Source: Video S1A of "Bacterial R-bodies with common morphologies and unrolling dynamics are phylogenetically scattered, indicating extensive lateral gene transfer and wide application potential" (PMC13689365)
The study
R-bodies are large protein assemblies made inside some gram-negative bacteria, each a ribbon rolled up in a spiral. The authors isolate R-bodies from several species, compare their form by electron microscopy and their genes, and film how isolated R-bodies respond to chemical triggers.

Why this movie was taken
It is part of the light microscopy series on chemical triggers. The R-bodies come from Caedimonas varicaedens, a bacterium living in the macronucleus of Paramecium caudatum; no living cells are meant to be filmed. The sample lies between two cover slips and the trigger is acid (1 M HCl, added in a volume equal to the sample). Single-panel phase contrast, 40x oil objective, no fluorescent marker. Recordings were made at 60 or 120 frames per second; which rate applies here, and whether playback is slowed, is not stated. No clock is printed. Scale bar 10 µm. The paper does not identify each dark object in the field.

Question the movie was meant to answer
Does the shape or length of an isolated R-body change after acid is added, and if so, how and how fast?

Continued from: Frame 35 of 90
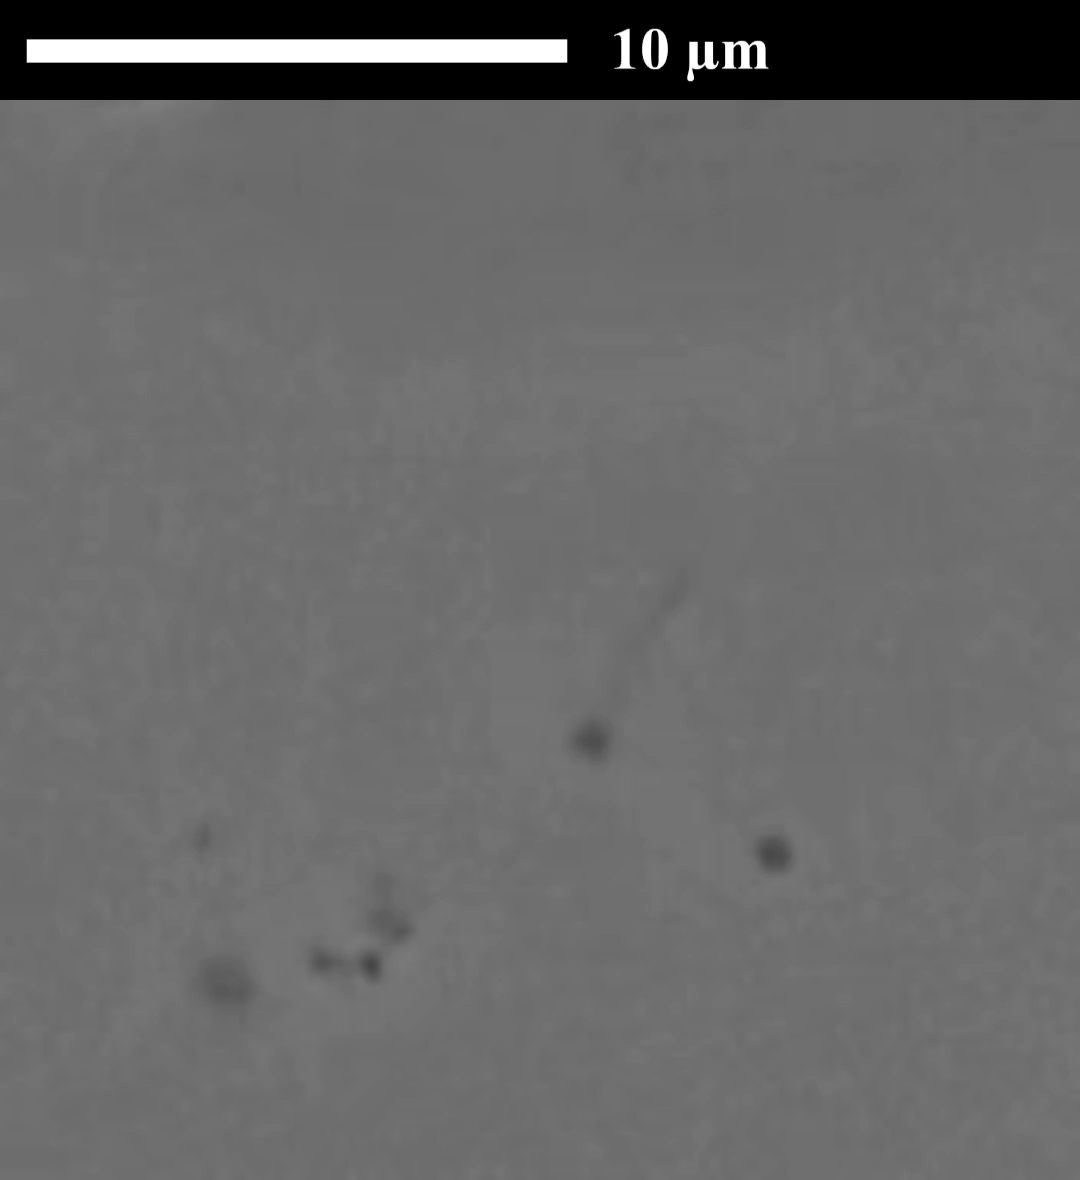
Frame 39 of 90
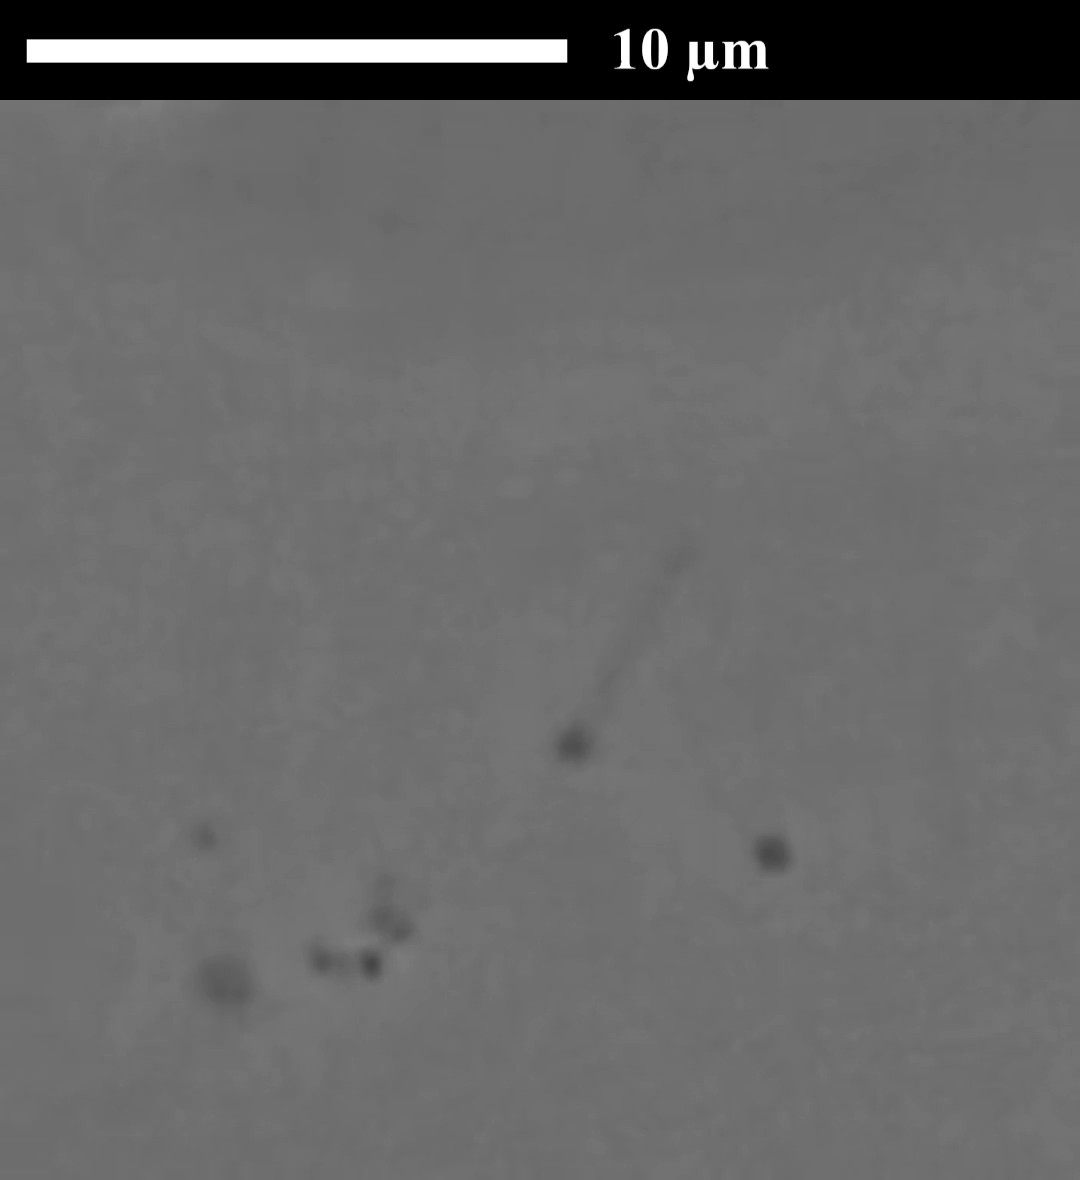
The R-body makes another short stroke and then nearly stalls: its span from core to tip grows from about 3.5 to 4 µm in the first frame (about 8 to 17 ms if playback is unslowed), then only to about 4.2 µm over the next three. This time both ends separate, with core and tip each moving roughly 0.3 µm outward in that first step. The tip is therefore not firmly anchored, which corrects my earlier suggestion; its faintness limits the precision.

The extension is now straighter and continuous with the core, as expected of a stiff protein tube rather than a slack ribbon. Repeated strokes and slowdowns suggest that groups of turns switch in bursts, perhaps as protonation spreads, with drag opposing them. The core keeps about the same width and density. Release of inner turns from within an intact outer coil would fit that, but so would outer-turn release with much ribbon still wound, or debris attached to the core. The neighbouring particle remains compact.

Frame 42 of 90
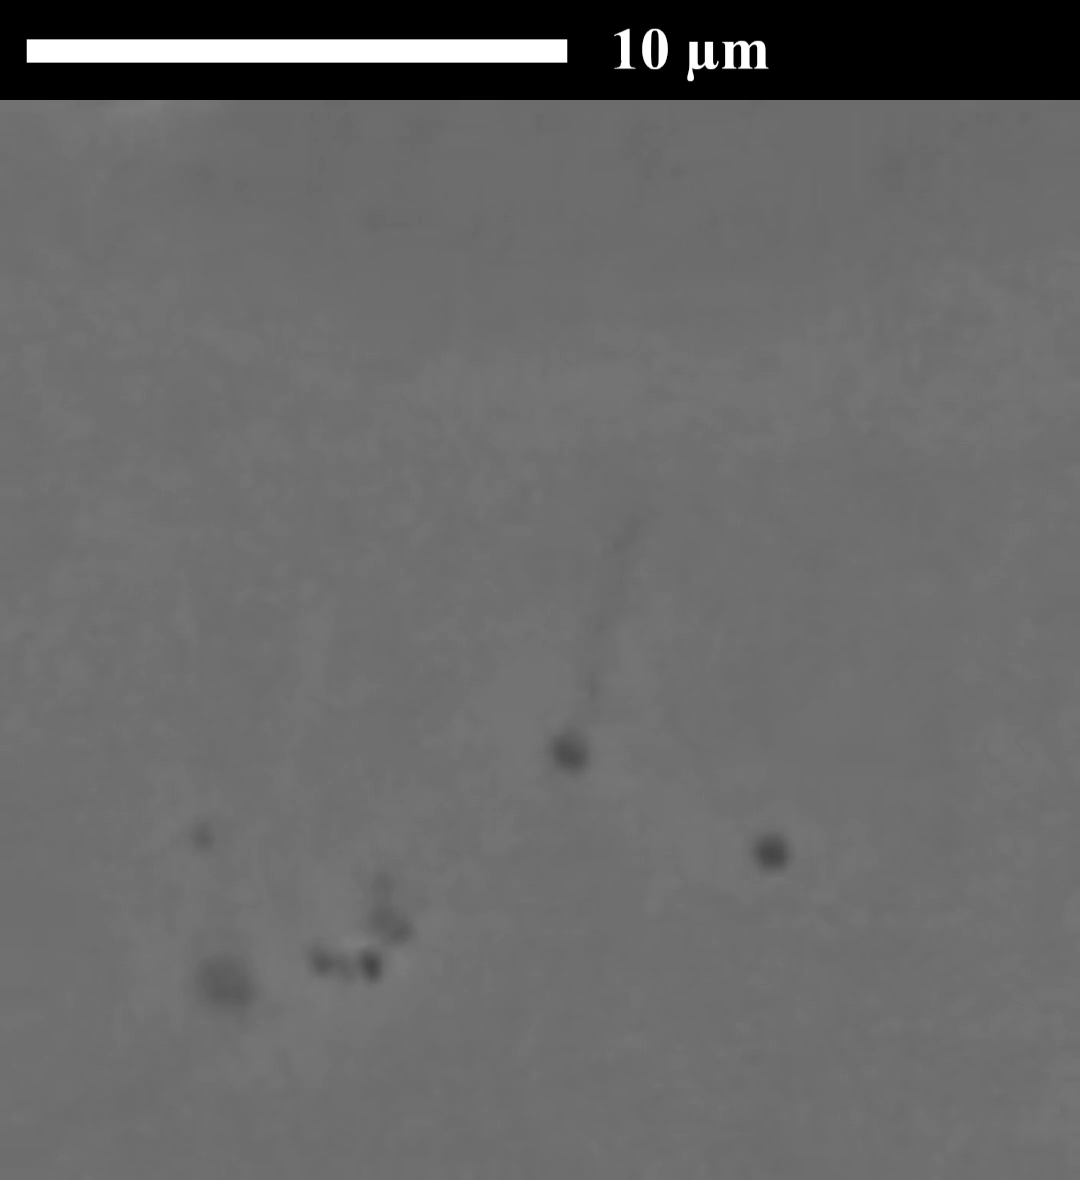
The R-body holds nearly still for two frames, then its extension swings about 12° in a single frame, pivoting close to the core. The tip sweeps sideways by almost 1 µm while the core shifts only about 0.2 µm, roughly away from it. The core-to-tip span reaches about 4.5 µm, a gain of only 0.2 to 0.3 µm, which is close to what the faint tip allows me to measure.

If playback is unslowed, thermal rotation of a rod this long would typically be only a few degrees per frame, so the swing probably has a mechanical cause. Turns released unevenly around the coil could have pushed off-axis, or the tube or core may have slipped from a contact with the glass. The core now looks obliquely elongated, consistent with the coil tilting, though it stays dense. The extension looks slightly bent, so the "stiff tube" may flex somewhat under load. The neighbouring particle stays in place, arguing against flow.

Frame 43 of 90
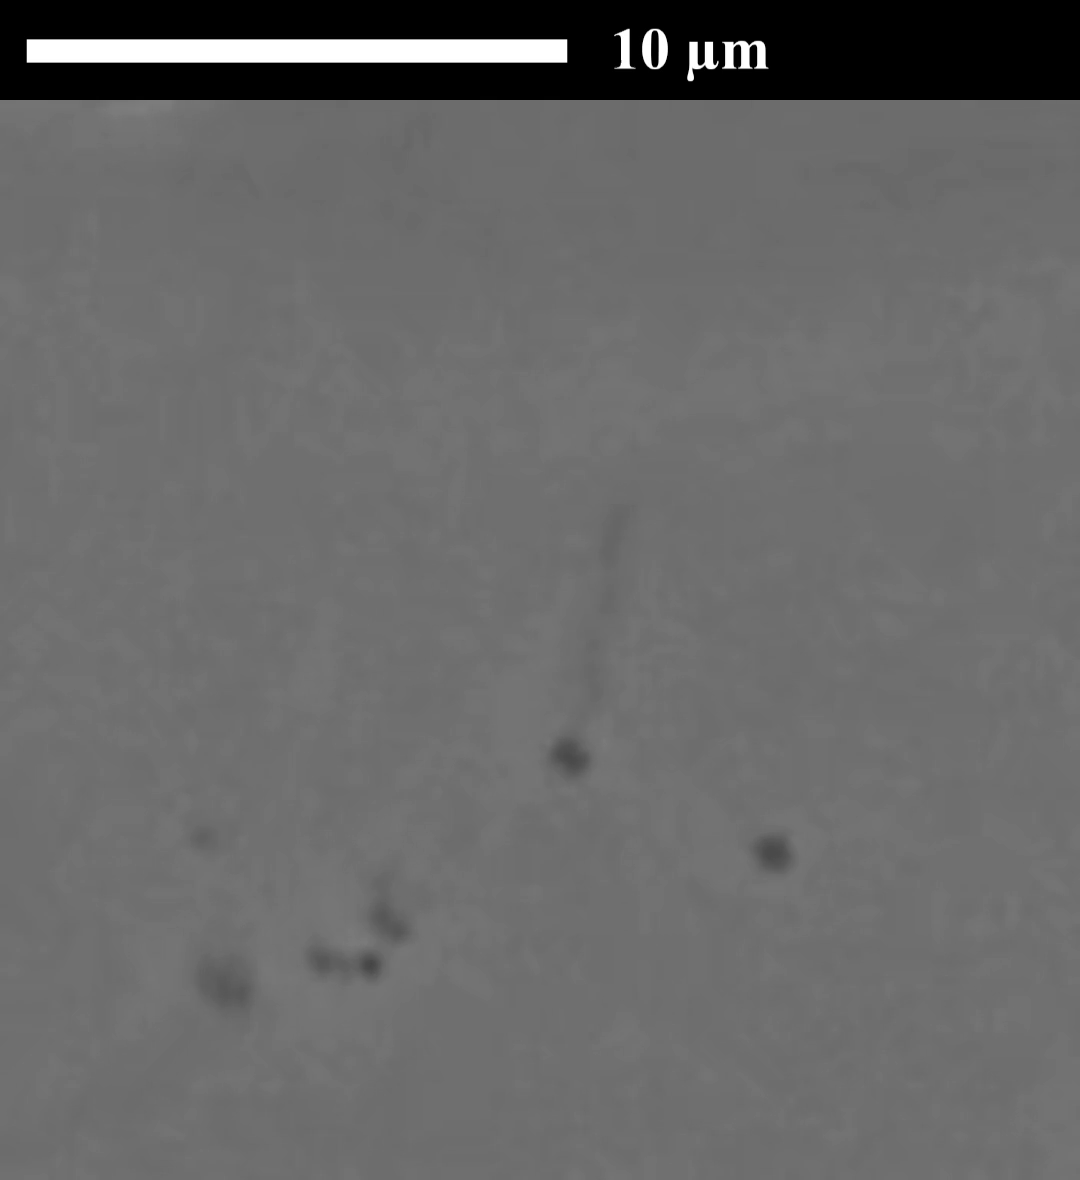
The R-body keeps extending slowly, if at all: its core-to-tip span grows from about 4.5 to 4.8 µm in this single frame, near the limit set by the faint tip. Tip and core move slightly apart, by about 0.2 and 0.1 µm along the axis, which fits a little more ribbon being released rather than the whole assembly drifting.

The extension also turns by about 5°, much less than in the last step. Thermal rotation could account for much of this if playback is unslowed, though a bent tube springing straighter could contribute. It remains gently curved, so strain may not be fully relaxed.

The core stays dense but now looks two-lobed, with a notch near the side where the extension leaves. A tilting coil, or turns shifting unevenly around the exit, could look like this, but compression may exaggerate the notch. It does not settle whether inner or outer turns are released. The neighbouring particle remains compact.

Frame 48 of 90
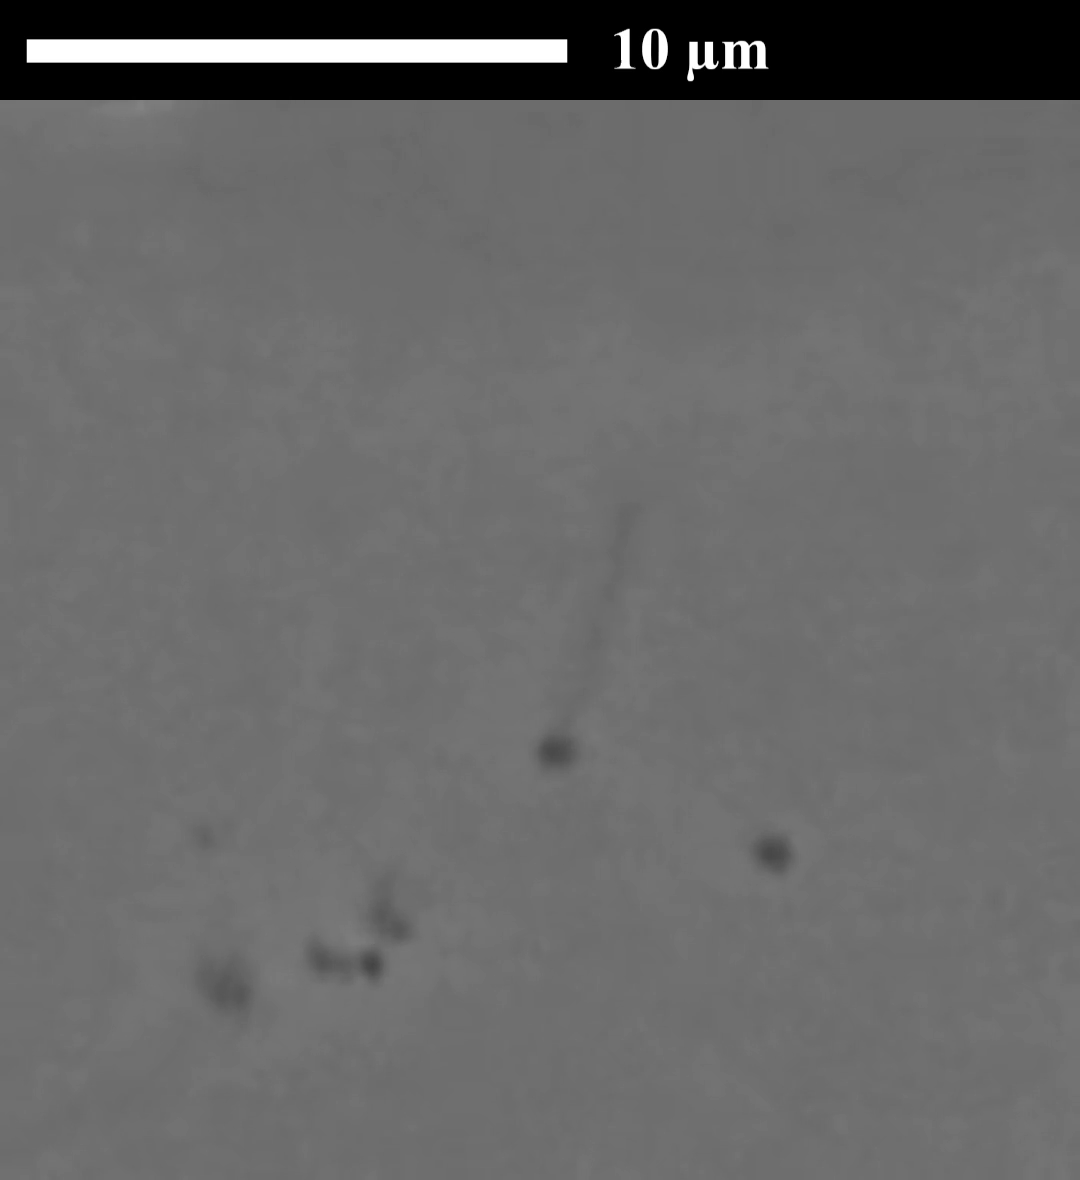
The R-body has paused again, partly unrolled: its core-to-tip span stays at about 4.8 µm throughout this interval (roughly 40 to 80 ms if playback is unslowed), so little or no new ribbon is being released lengthwise. The remaining turns may still be waiting to switch, or the assembly may be near its final length; a dense core of nearly unchanged width does not show how much ribbon is left.

After holding still for two frames, the core shifts sideways by about 0.3 µm while the tip moves much less, turning the assembly by about 5°. Brownian motion could account for this without further unrolling. The lower part of the extension curves gently to meet the core, perhaps because the tube flexes where it leaves the coil.

The core loses its two-lobed look and becomes a smooth oval as this shift begins, so the notch was probably a matter of tilt, focus or compression rather than lasting rearrangement of the turns. The neighbouring particle remains compact.

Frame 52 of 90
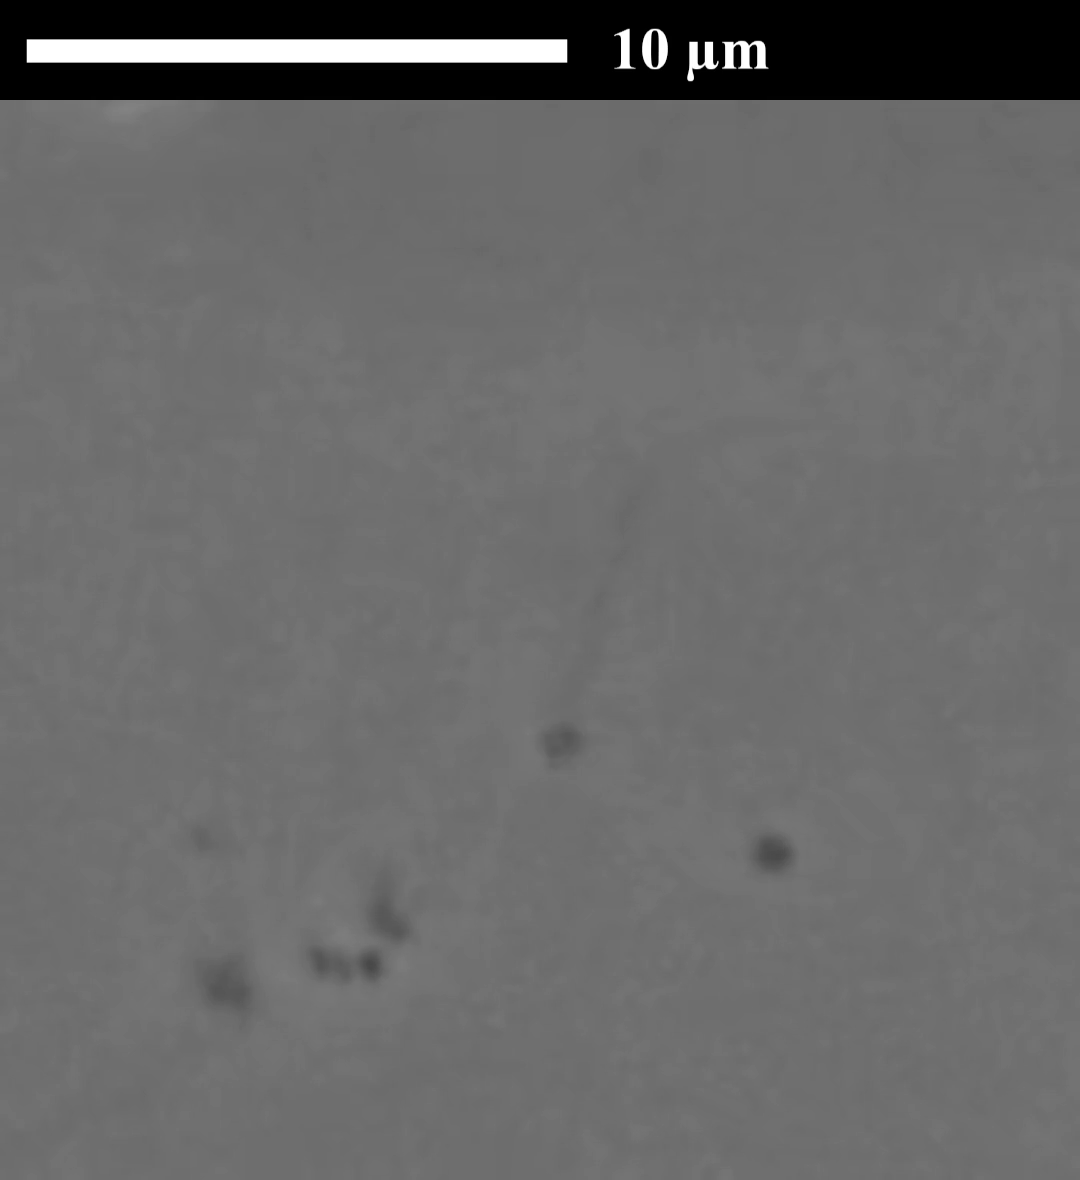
The R-body remains partly unrolled and lengthens little, but its coil begins to lose substance. The core-to-tip span goes from about 4.8 to roughly 5 µm, a gain no larger than the uncertainty set by the faint tip. The strong strokes seen earlier have not resumed.

The clearer change is in the core, which broadens slightly, then in the current frame becomes distinctly paler and uneven, with a lighter middle, as it shifts about 0.2 µm toward the extension. Its total darkness falls by about a quarter while its width barely changes. Defocus should spread the same darkness over a wider spot, and the neighbouring particle stays dense and compact, so ribbon leaving the coil is the more likely reading; a hollow coil tilting toward the viewer remains possible. A lighter middle would fit inner turns leaving first, but it is too poorly resolved to settle that. The extension fades at the same time, so any matching gain in length cannot be measured, and one pale frame does not establish that the core has emptied.

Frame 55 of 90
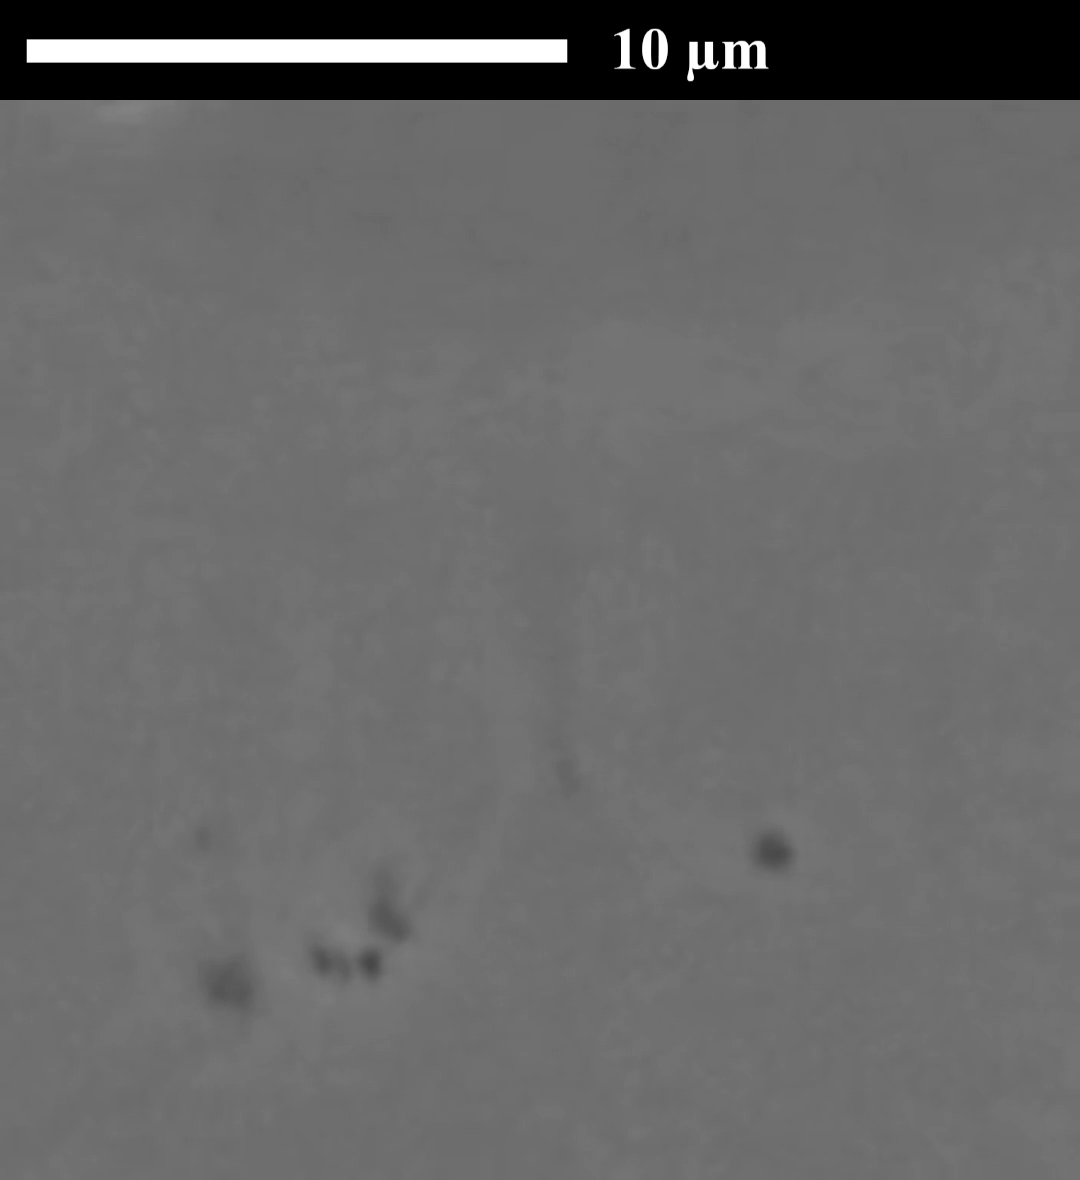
The R-body's coil gives up most of its remaining ribbon. In one frame (about 8 to 17 ms if each frame is one recorded frame), the already paling core collapses from a round particle about 0.8 µm across to a pale, elongated remnant roughly 0.4 to 0.5 µm wide, and its darkness falls by nearly half. Defocus would be expected to blur and broaden it rather than narrow it, and the neighbouring particle is still dense, so this continues the loss of substance seen last time. Rotation of a flattened coil could add to the change.

The extension swings about 15 to 20° in the same step, as an uneven release of the last turns might cause. The remnant then holds for a frame before moving about 0.5 µm away along the extension and paling further, consistent with another unrolling stroke. By then less than a quarter of the darkness it had before it began to fade is left. However, the far tip has faded into the background, so neither a length gain nor completion of unrolling can be established, and inner-turn versus outer-turn release stays open.

